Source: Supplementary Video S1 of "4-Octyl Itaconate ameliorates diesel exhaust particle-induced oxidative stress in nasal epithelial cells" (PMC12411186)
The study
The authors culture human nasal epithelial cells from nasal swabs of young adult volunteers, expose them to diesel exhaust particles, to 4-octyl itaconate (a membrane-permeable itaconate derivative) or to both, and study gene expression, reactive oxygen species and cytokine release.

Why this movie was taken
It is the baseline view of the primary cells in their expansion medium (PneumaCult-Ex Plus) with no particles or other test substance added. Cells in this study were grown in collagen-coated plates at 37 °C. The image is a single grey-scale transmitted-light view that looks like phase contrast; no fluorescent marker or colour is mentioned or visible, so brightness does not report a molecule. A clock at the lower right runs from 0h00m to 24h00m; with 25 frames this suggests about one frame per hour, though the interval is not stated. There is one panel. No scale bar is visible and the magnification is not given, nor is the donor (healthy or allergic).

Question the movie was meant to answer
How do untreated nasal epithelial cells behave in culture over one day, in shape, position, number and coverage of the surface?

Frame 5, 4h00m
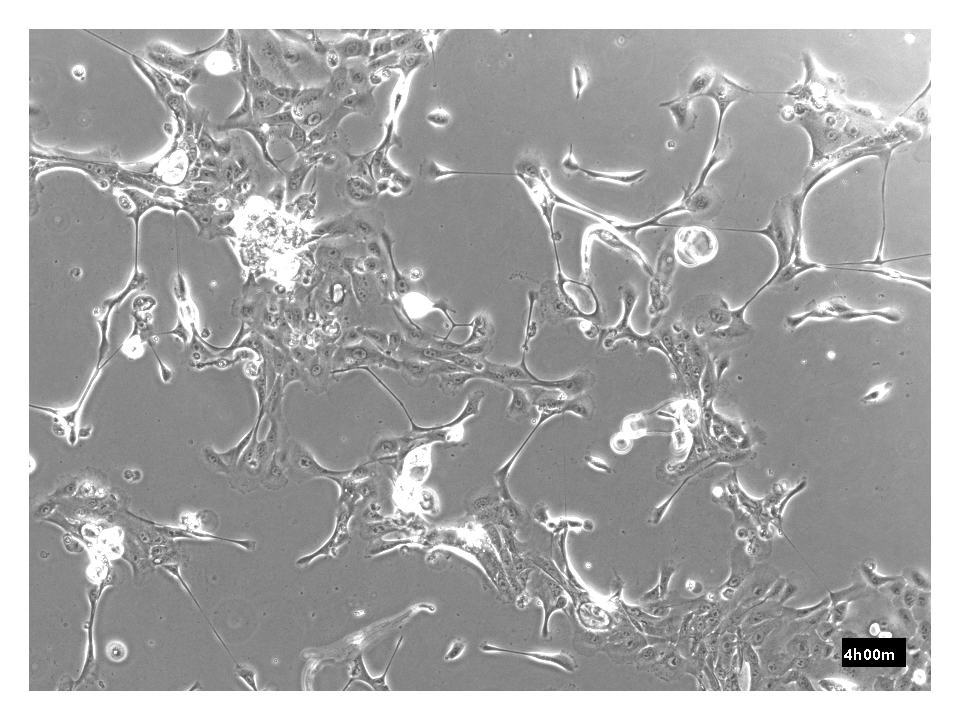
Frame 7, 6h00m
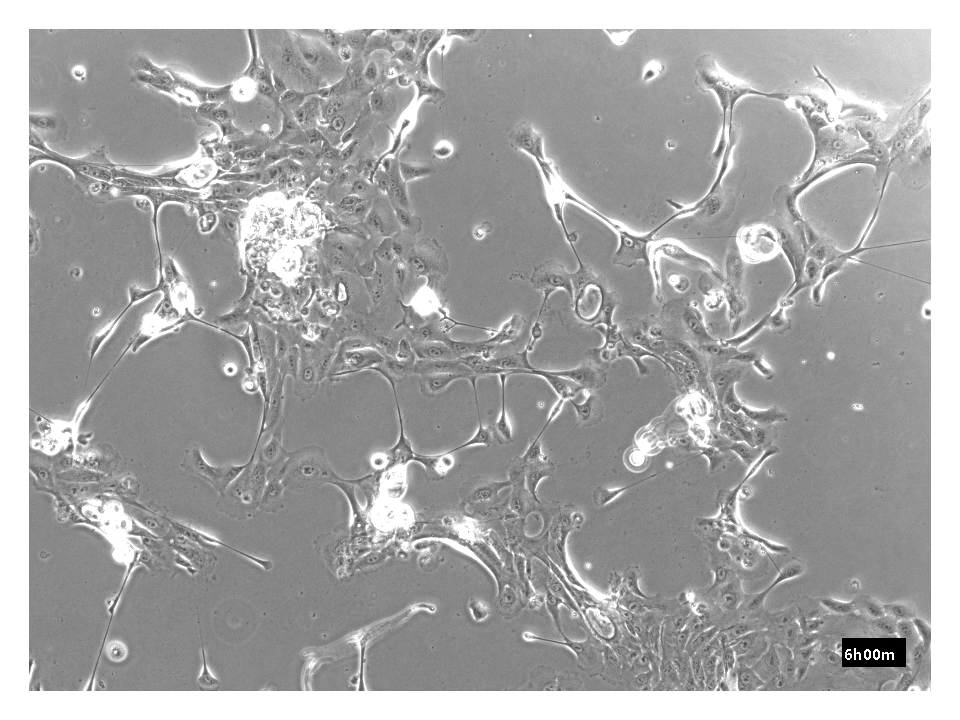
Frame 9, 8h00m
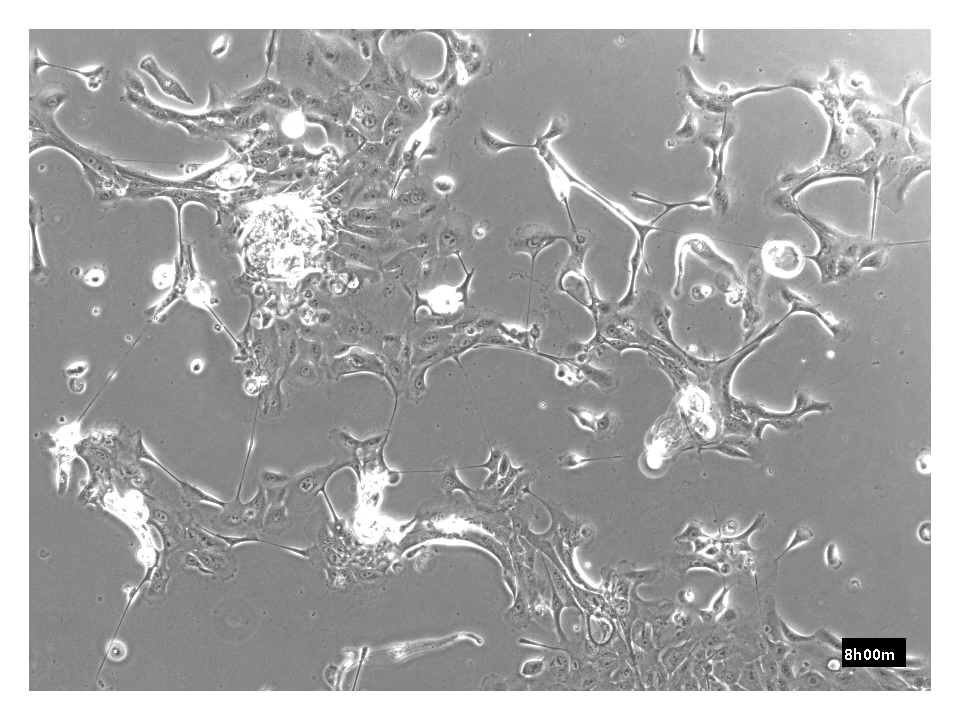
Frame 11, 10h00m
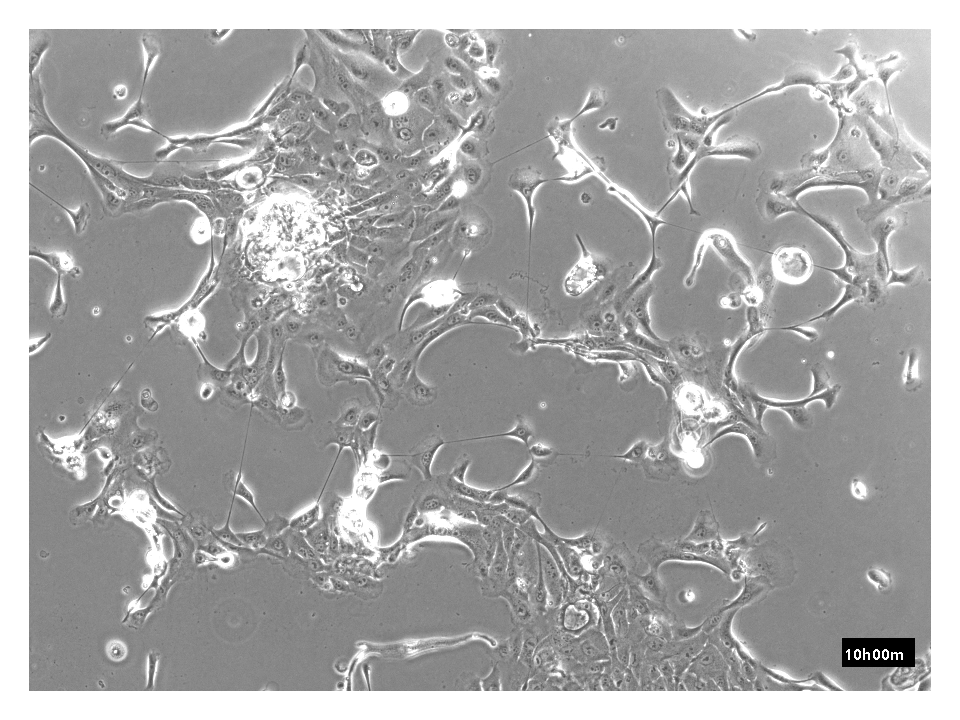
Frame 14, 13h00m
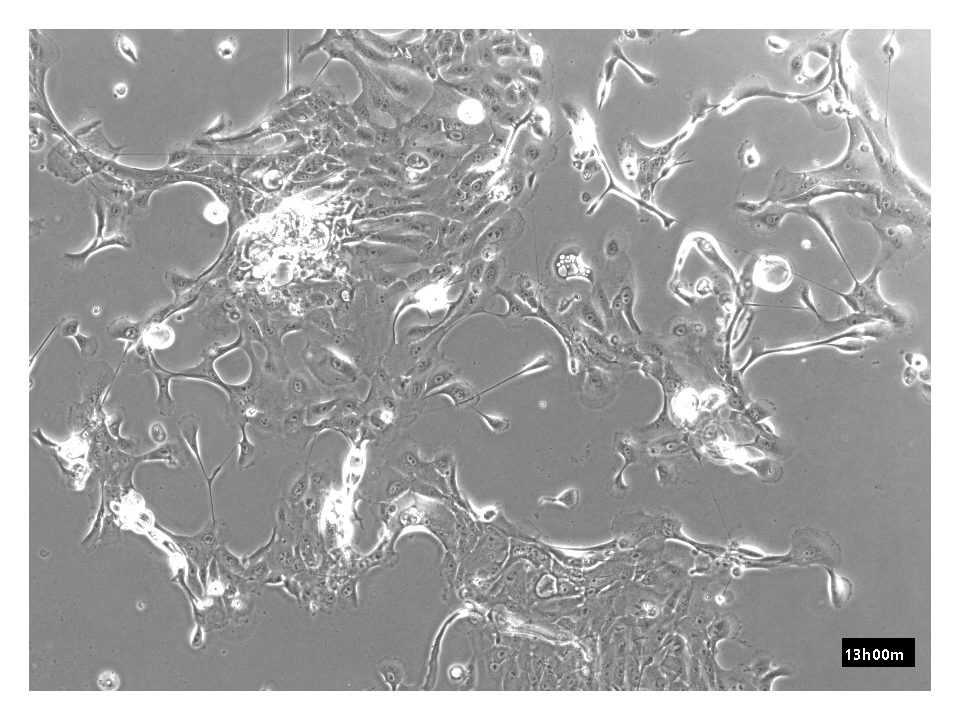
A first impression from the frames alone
A cell seems to climb a leftover tether off its island. Seen: after the multicellular column thins to a beaded thread (7-8h), the bead sits lower at 9h, where a cell of the lower band raises a pointed lobe at the thread. At 10h a cell body lies against the thread; at 11h it is in the gap with thread above and below; at 12-13h it is Y-shaped and still aligned with it. The notes treat threads as passive remains. Inference: a tether may guide a cell back across bare ground, so a failed link would direct its own repair. A cell merely pulled up by a shortening thread is the alternative. In other cells, retraction fibres can guide later protrusion and migration.

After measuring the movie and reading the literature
Cell crosses and bends a thread, not climbs
A nasal epithelial cell that seemed to climb a thin thread between two cell islands actually crawls obliquely across it, bows it sideways for about three hours, and leaves on the other side, after which the thread is straight again.

What would decide the cause, cutting the thread, focus series and frames every few minutes, is absent. An unbiased test of headings was not run either. What follows is mainly one event.

Between 7 and 8 h one limb of a multicellular column in this untreated nasal epithelial culture draws out into a straight, beaded thread joining the upper sheet to the lower band. The first reader saw a lower-band cell meet it and thought it climbed back along it. The cell and the thread are real. The climb is not supported.

The cell lies just right of the thread at 9 h. At 10 h it overlaps the intact thread, its ruffled front already on the left and its tail still on the lower band at the right. At 11 h its body is on the left. The Y at 11-13 h is two objects: a bent thread with the bead on its right arm, and the cell leaving from the apex up and to the left. From 10 to 13 h the nucleus moves 60 px across and 43 px along the 10 h axis.

The thread records the contact. It deviates 1-2 px from straight at 8-9 h, 14-18 px at 11-13 h, and 2-4 px at 14-15 h once the cell has gone; a second trace agrees. The bead stays on the thread, so it did not become the cell. That the thread is taut and mostly free of the dish is inference.

Pulling by a shortening thread fits poorly: its ends moved apart, 94 to 123 px, during approach and crossing. Guidance has some support. After the crossing step the cell's path turns more along than across the old axis (41, then 36 degrees), but the turn continues after release (23 degrees, one cell, one step), and the cell diverges from the upper arm throughout.

Of four cells picked by eye on this line, two cross completely, in opposite directions (A, B). C is seen only leaving sideways, with a 12.5 px bend that is gone an hour later. D runs at 39 degrees and is still over the line at the end, when another cell body lies along the thread. These do not show a shared heading, but they do not exclude weak guidance.

The passages read from the paper present the movie only as typical growth; Fig 1B appears to be a late still of this field. The nearest literature is bronchial epithelial bridges, through which whole cells appear to migrate. Sideways bending of nanotubes with tweezers and of suspended fibres by cells is known. This is a modest new instance.

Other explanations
1. The thread guides the cell (first reader). About 12%. For: the cell meets the thread, then turns upward (step angle 72 to 36 degrees); cell D's path is 39 degrees and a cell lies along the thread at 24 h. Against: cell A crosses to the far side, ruffle and body diverge from the upper arm (about 29 to 60 degrees), the upward turn continues after release (23 degrees), and cell B crosses the other way.

2. A shortening thread pulls the cell up. About 3%. Against: end-to-end length grows 94, 106, 120, 123 px over 8-11 h (it later falls, but those endpoints were set by where the upper sheet or cell B covered the thread). A bowed taut thread would pull the cell rightward, opposite to its motion (inference).

3. The bead becomes the cell, or the cell travels inside the thread. About 2%. Against: bead and cell are separate in frames 10-14, and the bead stays on the thread in frames 15-16 after the cell has gone.

4. Overlap in different focal planes without contact. About 5%. Against: the apex sits at the cell and the thread straightens when it leaves. No focus series exists.

Under a second thread nearby, a lower-edge cell spreads roughly along it at 12-15 h. That whole edge is advancing, so it does not separate guidance from ordinary spreading.

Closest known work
Nearest, PMC2812493 (passages read): primary human bronchial epithelial cells form bridges between islands that hover above the substratum, 1-20 um wide, 50 um to over 1 mm long; entire cells appear to migrate through type II bridges. Same: human airway epithelium, elastic hovering links, phase time-lapse. Different: cells travel inside the bridge; here the cell is outside and crosses. The guidance idea is thus already in print for airway cells, and this movie does not show it.

PMC9806176 (passages read): a bead pulled sideways with optical tweezers bends urothelial nanotubes to a sharp apex; normal porcine ones bent in only 2 cases and in the example shown stayed bent. Different: tweezers, not a crawling cell.

PMC5809563 (passages read): cells on single or parallel suspended 400 nm fibres move only along the axis and can deflect free spans laterally. Different: synthetic fibres, no flat substrate.

PMC5862898 (passages read): membrane tethers in 4T1 carcinoma clusters restrict departure. Different: the tether is the moving cell's own.

PMC7614879 (abstract only): a cell's own retraction fibres guide spindle positioning and keep a memory of interphase shape.

Left as new: one clear event (cell A) of a crawling cell bowing and releasing a cell-made thread. Ten searches found no such report; the search is narrow.

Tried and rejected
- My first reading that 4 of 4 cells crossed was wrong: a closer look leaves 2 complete crossings (A, B); C begins on the line and D ends on it.
- At 10 h both traces (8.6 px; 6 px) run into the cell body, so that frame was dropped. At 24 h the trace (7.7 px) runs through cell bodies and is not used.
- Reading the Y as the cell's own shape was rejected at higher zoom.
- Drift or splicing was rejected.
- Passive hauling was rejected from thread lengthening at 8-11 h.
- A population test of headings near and far from threads was not run: few clear threads and hourly frames. The four cells were picked by eye.

